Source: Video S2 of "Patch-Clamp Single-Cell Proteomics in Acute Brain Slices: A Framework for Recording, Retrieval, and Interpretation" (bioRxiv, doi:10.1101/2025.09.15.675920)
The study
The authors record from single neurons with a glass patch pipette in acute brain slices, pull the cell body (soma) out of the tissue with the same pipette, and measure its proteins by mass spectrometry. They ask how the way a soma is retrieved affects what can be concluded from its proteins.

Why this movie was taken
It documents the retrieval of one cell, neuron #7, a layer 2/3 pyramidal neuron of the medial prefrontal cortex in a 300 µm coronal slice from a 75-day-old Wistar rat. The aim was to keep the whole-cell seal while moving the soma towards the slice surface, with light suction (-50 to -140 mmHg) through the pipette. Imaging is live differential interference contrast (DIC), greyscale, with no fluorescent marker or drug treatment mentioned. It is a single view inside a camera preview window with black side borders. Playback is about 7 times real time; no elapsed-time clock or scale bar is visible in the frames supplied. Many frames are duplicates.

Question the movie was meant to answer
What happens to the soma, the pipette and the nearby tissue during withdrawal?

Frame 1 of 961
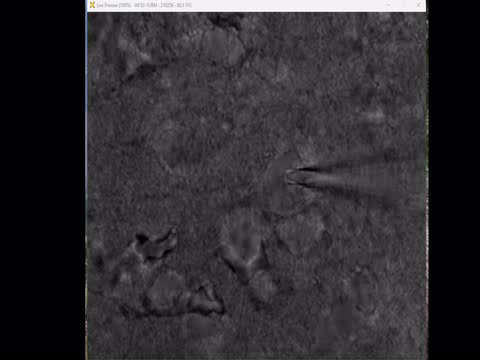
A layer 2/3 pyramidal neuron of the rat medial prefrontal cortex sits at the centre, still embedded in neuropil, the dense felt of dendrites, axons, synapses and glial processes that anchors it. Such a neuron normally gathers synaptic input on its dendrites and fires through its axon, while its soma holds the nucleus and makes much of the cell's protein. In whole-cell mode, the membrane seals to the glass by a gigaohm contact and the patch beneath is ruptured, so cytoplasm and pipette solution are continuous. The experiment now asks whether that membrane–glass bond can carry the soma out under light suction, against the pull of its own processes and the surrounding tissue, and what comes with it.

At this moment the neuron is held but apparently not yet displaced. The pipette tip lies within its broad, smooth, faint outline, and the soma keeps a rounded contour without an obvious stretched neck. This fits an attached, intact cell, although DIC cannot confirm the electrical seal. Several neighbouring somata lie close below it, also with smooth surfaces. Farther away, angular, sharply edged profiles are probably slicing-damaged cells or gaps around them, common near a slice surface. These neighbours provide references for how far the pull spreads through the tissue.

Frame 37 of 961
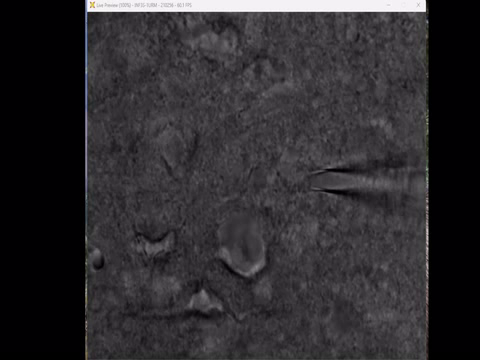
The patched neuron cannot yet be said to have moved: the viewing plane changed. Between frames 19 and 25 almost every cell changes appearance at once. The patched soma's outline fades, the neighbour beside it fades too, and another neighbouring soma gains a crisp lower border. Local traction would not reshape cells across the whole field. The pipette now shows a wider, open-ended section farther up its taper, so the focus has probably moved toward the slice surface, as when following a cell upward, leaving the tip and soma below. Some retraction of the pipette cannot be excluded.

The neighbouring somata that can still be identified keep their lateral positions, with no tissue visibly streaming toward the glass. The surrounding neuropil therefore shows no clear sideways deformation, although vertical lifting would be hard to see here. From frames 25 to 37 little else changes. Whether the soma remains sealed, and whether its dendrites and axon are under tension, is hidden until its membrane returns to focus.

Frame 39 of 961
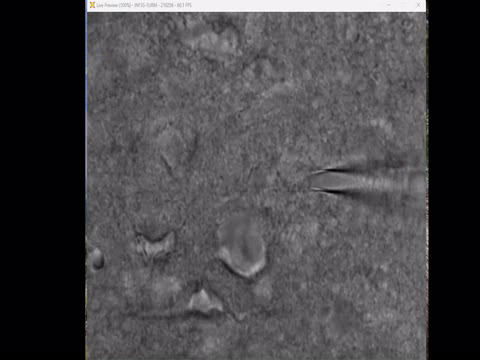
The neuron and its surroundings did not visibly change over this short interval. The whole field brightens evenly, which is a shift in illumination or camera exposure rather than swelling or a change in any cell. The neighbouring somata keep their outlines and positions, including the large smooth one nearest the pipette, and the glass has not moved relative to them.

The neuropil therefore shows no new sideways strain, and no cell nearby is being dragged toward the pipette. If suction is already on, its pull is either too weak to shift this anchored tissue or is being taken up locally at the patched membrane. That soma remains too indistinct to tell whether it is intact, stretched or still sealed, so the steady neighbours say nothing about the state of the seal itself.

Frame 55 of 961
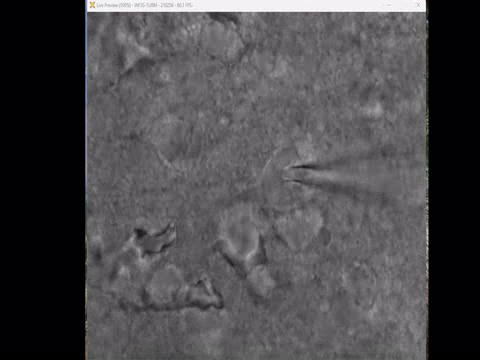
The patched neuron is still in place at the pipette tip, with no sign yet that it has been pulled from its bed. As the focal plane returns deeper, briefly at frame 50 and further by frame 55, its soma reappears as a faint, smoothly curved membrane around the narrow glass tip, with no drawn-out neck. This supports the earlier reading that the soma had only gone out of focus, and makes a lasting retraction of the pipette unlikely. A rounded contour suggests the membrane has not collapsed or torn, though it cannot prove the seal holds.

Other somata emerge in this plane, including one just below the pipette, while the large neighbour shows a narrower, tapering base. These are different levels through the cells, not cells swelling or shrinking. Their lateral positions hold, so the neuropil is probably still anchoring the patched neuron through its dendrites and axon, without visible sideways strain. The angular profiles persist through depth, consistent with damaged cells or tissue gaps.

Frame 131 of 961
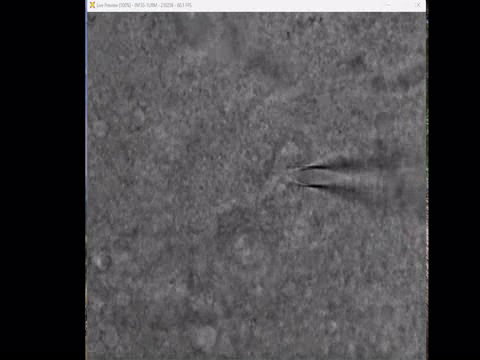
The pipette now appears to be lifting away from the plane of the surrounding cells, the first good evidence that withdrawal has begun. Up to frame 83 the glass tip and the neighbouring somata could be seen sharply together. By frames 105–121 the large neighbour and the angular profiles look much as they did before, but the pipette is blurred, so refocusing alone cannot explain the change. At frame 131 the glass is sharp again against fine neuropil, with those neighbours lost from view, probably because the operator followed it toward the slice surface.

The patched soma itself changes shape beneath the lifted glass. A curved membrane still bounds it at 105–111, but by 115–121 it is angular and narrows into a dark taper running toward the large neighbour. That is probably a proximal dendrite or the axon's base coming under tension, although a gap opening along the process would look similar. Through 125 the neighbours keep their lateral positions, so the pull is concentrated on the patched cell. The smooth body stays directly below the glass, which favours an attached cell, but DIC cannot show whether the seal holds.

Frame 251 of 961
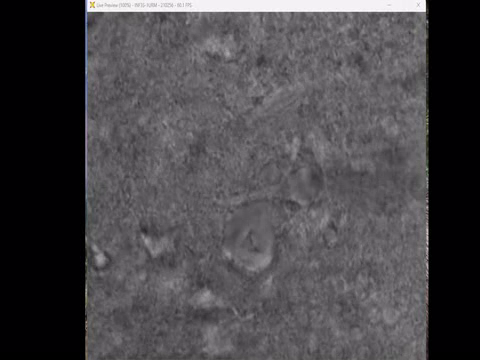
The patched soma is probably being raised in steps with the glass while the operator surveys through the depth. The pipette mouth comes sharp at successively shallower levels: at frames 165–187 the top of the large neighbour is still in view, whereas at 239 that neighbour is only a ghost. Around 151 the plane rises high enough for smooth, bath-like areas to appear, so the cell lies shallow.

A smooth rounded profile appears beside the tip at 191, and at 247–251, just below the mouth, a round body with a continuous border hangs under the glass shadow. Since frame 111 it has moved in the direction of retraction by about a third of its own width, after allowing for a drift shared by the whole field. The body's place directly below the mouth makes it probably the patched soma, rounded up under load as its membrane is pulled upward and its processes hold it from below.

The large neighbour returns sharp and smooth-edged, displaced little more than distant cells, so the pull is still local. The seal cannot be judged from these images.

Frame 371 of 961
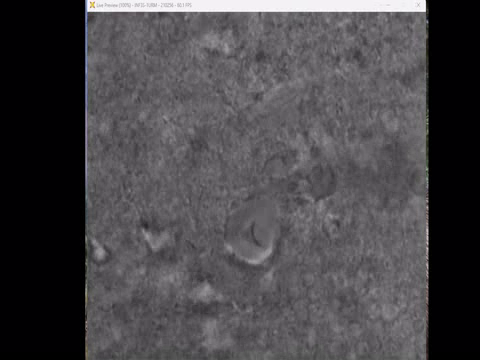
The patched neuron is now being drawn along with the pipette. The glass tip retreats slowly and steadily between frames 291 and 331. When the plane returns to soma depth, a rounded body lies beneath it, well displaced from its frame 251 position in the direction of retraction. This shared movement makes it more likely that the body is the patched soma than a neighbouring cell. At frame 351 its curved membrane looks continuous, with no obvious neck, as expected if the bond is bearing load, although the seal itself cannot be seen.

The tissue is also yielding locally. Next to the patched cell, the large neighbour becomes slanted and extends toward the retreating soma, its internal crease bends, and a smaller rounded profile shifts too. More distant features move much less. Entangled dendrites, glia and matrix probably transmit this pull, so the soma may still be tethered. Focus contributes to the neighbour's new outline, but the similar appearance of the angular profiles argues against focus alone.

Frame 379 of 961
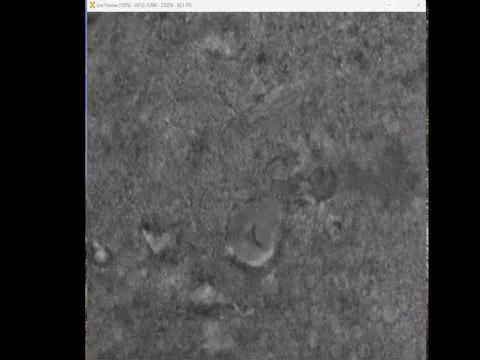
The patched neuron makes no net progress here. The view sweeps quickly down through the tissue and back up, and the cells end almost exactly where they began. The rounded body near the glass, the large neighbour's slanted outline and its curved internal crease all return at frame 379. No lasting strain was added, so the cell and surrounding neuropil are probably holding steady, although DIC cannot show whether the seal holds.

The downward pass gives a clue to what anchors the soma. At 373 and 377 a dark, smooth taper runs from the rounded body back past the large neighbour, away from the glass, much like the taper seen at 115–121. It is probably a proximal dendrite or the axon's base being drawn out, or a cleft opening along it; the blurred pipette lies on the other side, so it is unlikely to be glass shadow. This continuity supports the rounded body being the patched soma, still tethered.

Deeper still, the second neighbour from the opening frames comes back into view in its usual place beside the large one. The large neighbour loses its crease and looks more pointed there, so part of its slant depends on depth.

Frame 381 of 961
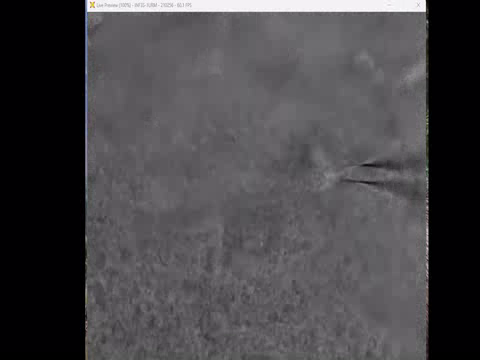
The neuron and its neighbours have not been shown to move; the view has switched within a single frame from soma depth to the slice surface, too abruptly for tissue travel, so this is a fast refocus or a cut in the recording. Fine neuropil now fills only part of the field, and the rest is smooth like bath, suggesting an uneven or sloping surface.

The glass is sharp here and converges almost directly above the rounded body seen a moment ago. That overlap modestly favours the body being the patched soma, hanging just below a tip that has come close to the surface, but a cell lying beneath the glass by chance would look the same. Pale, fuzzy material fans out from the end of the glass. It is probably out-of-focus membrane or neuropil drawn up around the tip, since dendrites and glia cling to a soma under traction. No distinct soma contour is visible at this level, so neither release nor an intact seal can be claimed.

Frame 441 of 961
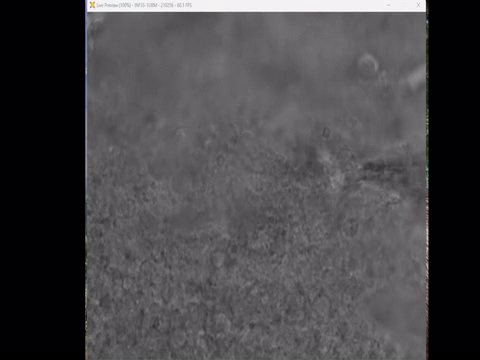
The pipette is probably drawing back slowly through the slice surface, now a better-supported withdrawal than at frame 381. From 391 to 421 its sharp section retreats slightly and the walls come closer together, then both walls blur by 441. The surrounding neuropil and several small round profiles, perhaps detached debris or cell fragments, stay focused and in place. A large refocus is therefore unlikely, although a slight one may contribute.

The pale material at the mouth creeps toward the glass while a small oval profile nearby stays still, so traction seems confined to tissue at the tip. A faint arched border beneath the glass may be neuropil tented upward by processes and glia still clinging to the soma. No soma contour or drawn-out dendrite is visible, so the cell could be attached below this plane or already lost. Neuropil now appears close around the glass, so the bath-like area I described at 381 was partly lost image detail.

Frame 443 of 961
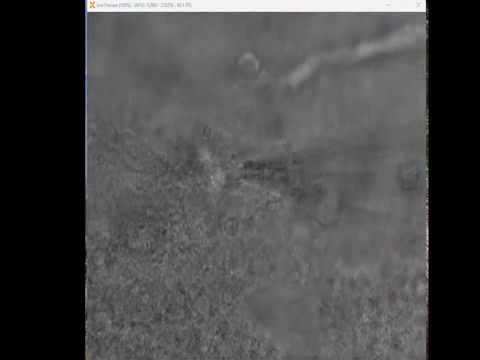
The neuron, its pipette and the slice surface made no detectable movement relative to one another. The small oval profile, the round profile farther off, the pale material at the mouth and the glass all shift together by the same distance, so the microscope view was moved. Traction on the cell would instead have changed the gap between the glass and the tissue, yet the pale material keeps its distance from the tip and the faint arched border beneath it survives. Any bond between the membrane, clinging processes and glass has therefore not visibly slipped or torn here, although the soma itself remains hidden.

The recentred view shows more of the shaft side, where the glass widens into blur as it rises above the slice. A smooth patch between areas of textured neuropil is probably a hollow in the cut surface. The pale, blurred strand beyond the cells could be a fibre or a loose tissue strip, but it was already partly visible, so withdrawal did not just pull it out.

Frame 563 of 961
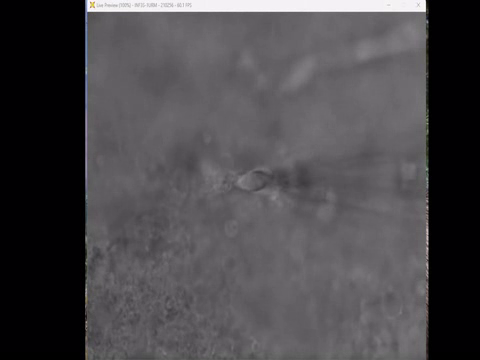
The patched soma has probably now been drawn out through the cut surface, still held at the pipette mouth. Around frame 457 a pale granular cone leads into the mouth, and from 469 a smooth, wedge-shaped body appears between that material and the glass. By 541 it has a continuous border and is in focus while most of the neuropil and the strand beyond are blurred, so it lies above them. At 553–557 the mouth itself comes sharp with the body bulging ahead of it, so this is cell material outside the glass, unlike the oval between the walls at 461–465, which is pipette lumen. By 563 the body is more compact and lens-shaped, perhaps elastic recoil as a tether loosens.

Its far end tapers into granular material, probably torn or stretched dendrite, glia and neuropil, which could be carried into the proteomic sample.

Focusing down at 523–529, the old soma site no longer holds a round body. A crescent-edged, irregular profile remains, with a dark taper running toward the unmoved large neighbour: probably a process left behind or a partly collapsed withdrawal track. In nucleated-patch extraction the membrane stretches and finally breaks, sealing on both sides (PMC8428855); part of this cell may likewise stay in the tissue. DIC cannot show whether the seal holds. The strand persists at depth, so it is more likely an embedded microvessel or fibre bundle.

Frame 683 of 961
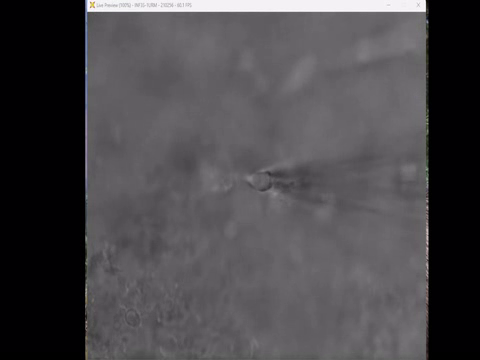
The body at the pipette mouth, probably the patched soma, is being drawn slowly into the glass while its connection to the tissue thins. From frames 563 to 683 its free end moves toward the mouth and its visible length falls by roughly a quarter, while the side against the pipette hardly moves. A gap opens to the granular material, which stays where it was, so less of it is coming along than I suggested at 563. Elastic rounding after a tether loosened would explain the early change from lens to sphere; the continued loss of length against a fixed mouth is better explained by suction pulling cytoplasm and membrane inward.

Dark, irregular material behind the mouth becomes clearer and creeps up the glass over the same interval, as expected of cell contents entering. From 643 the body narrows to a short point facing the gap, possibly a dendrite stump or a thin tether still under load.

The body's border stays equally sharp, so a change of optical section explains little of this. The border also remains continuous, arguing against gross rupture, but the membrane must be strongly deformed to enter so narrow an opening, and the seal is unproven.

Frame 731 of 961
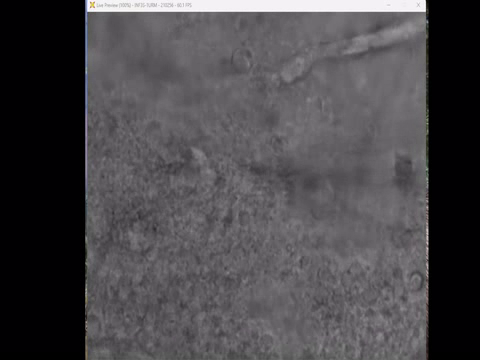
The soma-like body is still being drawn into the pipette, and it is not holding steady. From frames 683 to 713 its rounded part becomes clearly smaller against a fixed mouth, and by 723 it is little wider than the opening. Meanwhile the point facing the granular material grows longer and its end stays nearly where it was. That pairing suggests suction is swallowing the soft cell while a thin process, or membrane pulled out along it, still holds the far side. A small focus change contributes after about 720, but the shrinkage begins well before it. A membrane stretched this way could well leak, although DIC cannot show whether the seal holds.

By 731 the focus has dropped abruptly to the neuropil, leaving the pipette as a shadow and the body out of view. This supports the body sitting above the tissue. No open crater is obvious directly beneath it, so the surface neuropil has probably closed in or lost little. A small curved flap beyond the tip, already visible around 521, may be tissue lifted during withdrawal. The strand now shows a blunt, swollen end, making a cut microvessel more likely than a fibre bundle.

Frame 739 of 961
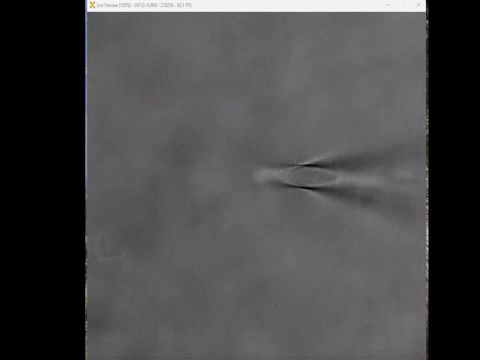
The patched cell, if still held, hangs from glass that now stands clear above the slice, while the tissue it left shows only local damage. On a rapid focus survey down and back up, smooth-bordered somata and the familiar angular profiles still fill the deeper layer, so the neighbours were not torn out with it. At the patched cell's old site lies an irregular furrow with a crescent-shaped edge (frame 735), and deeper a dark taper beside the large neighbour (733). Both look much as they did at 523–529, whereas at 351–379 a round body filled the place. The furrow is therefore probably the withdrawal track, where the soma left and neuropil partly closed in, with a dendrite or other process left behind in the taper; an older slicing cleft is unlikely.

At 739 all neuropil is out of focus. The pale blur ahead of the glass is probably the remaining soma or clinging material just below this plane. The sharp ellipse between the walls is the sloping pipette's lumen in oblique section, not a cell, and should not be confused with the body seen ahead of the mouth up to 727.

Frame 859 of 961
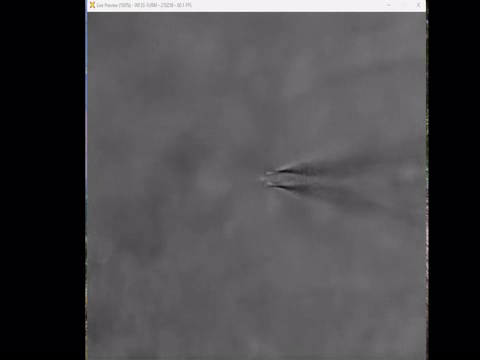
The pipette tip now stands free above the slice, and the last of the cell outside the glass is being reduced to a small cap. When the focus drops to the tip, the cap is drawn to a point facing the tissue at frames 753–769, then becomes a rounded bead about as wide as the mouth by 789–809. A soft body would round up like this as tension on a tether falls. It returns in nearly the same place at 837–841 after a focus excursion up the shaft. At 845–847, with focus slightly lower, a faint pale line spans the gap to the granular material; it may be a last fine strand, but it is too weak to be sure of.

The cap is far smaller than the lens-shaped body at 563. Given the gradual shrinkage at a fixed mouth before this, most of that body has probably entered the glass; a part left in the tissue cannot be excluded. At 853–859 only a small point still projects while granular material appears just inside the opening, so entry is probably continuing, though the slightly different focus contributes. The oval shifts up the shaft with focus at 819, supporting my view that it is pipette lumen, not a cell.

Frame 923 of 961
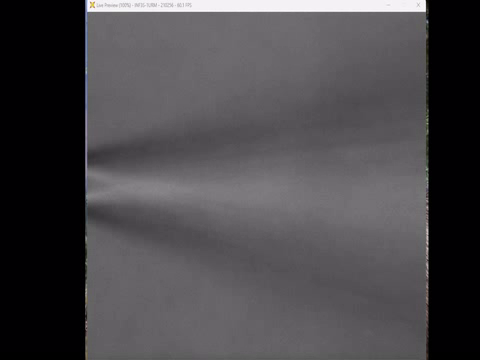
The last visible cell material is drawn into the pipette. At frame 859 a faint point still projects from the opening; by 875 it is gone and the mouth looks blunt. Inside the glass, pale granular material travels up the lumen from 859 to about 897, by around a mouth's width since it appeared at 849, and a second, darker rounded profile enters behind it at 877–893. The walls stay sharp and the blurred tissue behind barely changes, so real inward movement is a much better explanation than refocusing. Suction acting on a soft, detached piece of cell would do this. The material looks granular and uneven, as might cytoplasm, organelles and folded membrane squeezed through a narrow opening. It may be most of the soma or only part of it; DIC cannot separate these or show a nucleus.

At 913 the glass lies farther forward in the field, opposite to retraction, and by 923 its tip is outside the view and no tissue is visible. The view or pipette was relocated, so this says nothing about the cell's motion. Up to 902 no process or neuropil trails from the mouth, so the tether has probably parted.

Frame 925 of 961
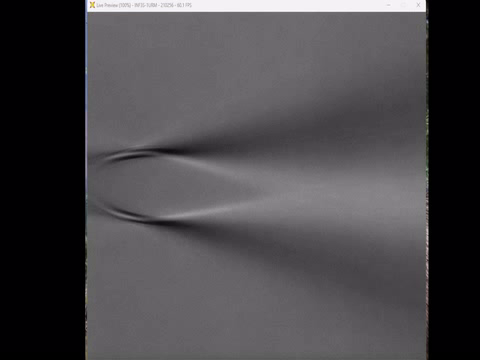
The cell material itself is out of sight, so this interval shows no change in the neuron, only that nothing recognisable has travelled into this stretch of the pipette. Within a single frame the blurred glass gives way to a sharp section of its walls, too abruptly for a cell to respond, so this is a refocus or a cut in the recording. The lumen between the walls looks smooth and empty, without granular cytoplasm, membrane or a soma outline. The material that entered the glass by 902 therefore probably still sits nearer the mouth, outside the view, although DIC would miss dilute cytoplasm or fine fragments.

With no tissue in sight, the sloping glass alone produces a lens-shaped outline with a smooth border. This confirms that ovals lying between the walls are pipette lumen. It does not apply to the body at 541–727, which lay ahead of the mouth. Whether the whole soma was retrieved stays open.

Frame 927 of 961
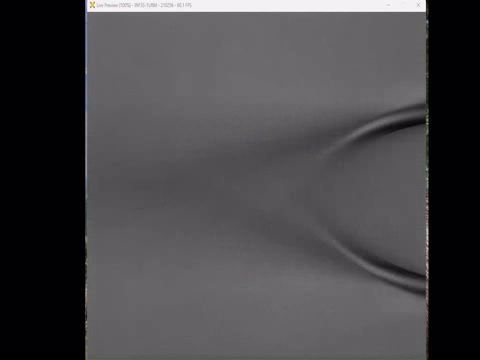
The cell material stays out of sight, so nothing can be said to have happened to the neuron or its fragment here. The sharp part of the glass jumps within a couple of frames from a narrow section to a much wider one farther up the shaft, while the lower taper blurs. That is a rapid upward refocus or a cut, not suction moving cell contents. This wider stretch of lumen also looks smooth, with no granular cytoplasm, membrane or soma outline, so the retrieved material probably still lies nearer the mouth, although DIC would miss diluted cytoplasm. For proteomics that position matters: the sample would be a small plug in the tip, easily lost or left on the glass when it is expelled. Whether the soma was retrieved whole remains open.

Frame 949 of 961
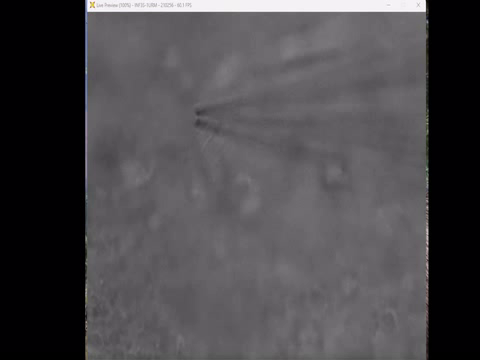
The cell material, now probably inside the glass, is mechanically free of the slice. Between frames 947 and 949 the glass tip moves sideways, across its retraction axis, while the blurred neuropil and rounded profiles beneath hold their positions. A dendrite or sheet of glia still under tension should have pulled that tissue or stretched visibly. The faint lines beside the tip at 949 could be a fine strand, but image blending during the movement is as likely.

No rounded soma or cap hangs from the mouth at 939–949, and at 939–941 its rim is sharp with nothing projecting. This fits the cell material having been drawn inside by 902, although loss of some of it cannot be ruled out. At 933 slight granularity in the lumen could be cell contents. A small clump just outside one wall is more likely debris clinging to the glass.

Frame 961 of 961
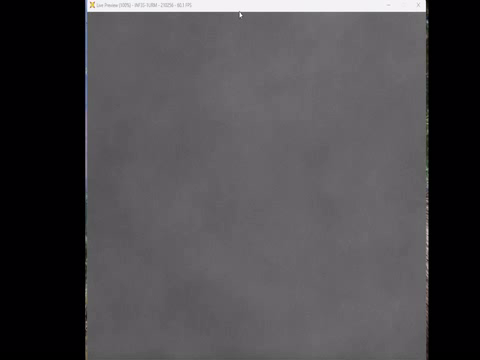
The pipette now leaves the slice with whatever it holds of the neuron, and no dendrite or sheet of neuropil is seen following it. After a jump to a sharp section up the shaft at frames 951–953, the glass vanishes by 955. Refocusing alone should have left a broad shadow, so the pipette was probably removed. This fits a tether already parted, although the mouth is out of focus and a fine strand would be missed.

A granular clump sits against the outside of one wall and shifts slightly with the glass, much like the one at frame 933. It is probably debris, perhaps torn neuropil or glial membrane, and could add foreign protein to the sample.

From 955 to 961 the slice is too blurred to show the neuron's former bed. The movie thus supports a soma drawn gradually into the pipette after it was lifted from the tissue, with local disturbance around its bed, but leaves open how much of the cell came along and whether its membrane stayed sealed.

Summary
A pyramidal neuron is anchored by its dendrites, axon, glia and matrix, while the pipette holds its membrane. Retrieval pits that bond against the anchors. No clock is visible, so times are frame numbers.

At frames 1–55 the soma surrounds the glass tip, with its neighbours in place. By 105–121 the glass lifts, and the soma turns angular and tapers toward a neighbour, probably along a process under tension. It then rises in steps: by 371 a rounded body below the mouth has moved well in the direction of retraction, and the nearest tissue follows slightly. From 469 a smooth body emerges above the cut surface, sitting ahead of the mouth by 541–563. It then shrinks steadily against the fixed mouth (563–723), becomes a small cap (753–841), and its last part enters the glass while granular material moves up the lumen (849–897). The tip later moves without dragging tissue (947–949) and is gone by 955.

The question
The soma, or a large part of it, comes out of the tissue at the mouth and is then drawn gradually inside; it does not stay outside as a round cell. In the companion movie of neuron #4, by contrast, a rounded soma still sits outside the mouth near the end. The pipette leaves the tissue cleanly, with at most one faint strand at 845–847. Nearby damage is local: at the old soma site a crescent-edged furrow and dark taper remain (523–529, 733–735), while neighbouring somata and angular profiles persist. DIC cannot show the seal, the nucleus or how much of the cell was collected. The authors report that this neuron gently entered the electrode and still fired, but with smaller spikes, which they attribute to a leaking membrane. The strong deformation seen here fits that, without proving it.

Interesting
First, the soma enters slowly, its free end moving in while a point still faces the tissue. In nucleated-patch work the stretched membrane breaks and reseals on both sides (PMC8428855); here the leak may come from squeezing through the mouth or from tearing a process. I am confident of the entry but not of the cause of leak. Continuous seal resistance with dye filling would separate them.

Second, the tapering profile at the old site persists after the soma has gone. If it is a dendrite or axon base left behind, the sample lacks proteins from there, such as those of the axon initial segment. Confidence is moderate, because a collapsed track would look similar. Biocytin filling and ankyrin-G staining of the slice afterwards would test it.

Third, tissue close to the cell shifted by roughly a quarter as much as the soma between 255 and 371, while distant cells did not. Traction may stress unpatched neighbours. A granular clump on the outside of the glass (933, 951–953) could also add foreign protein. Confidence is low for both. Calcium imaging of neighbours, and proteomics of pipettes passed through tissue without patching, would test them.

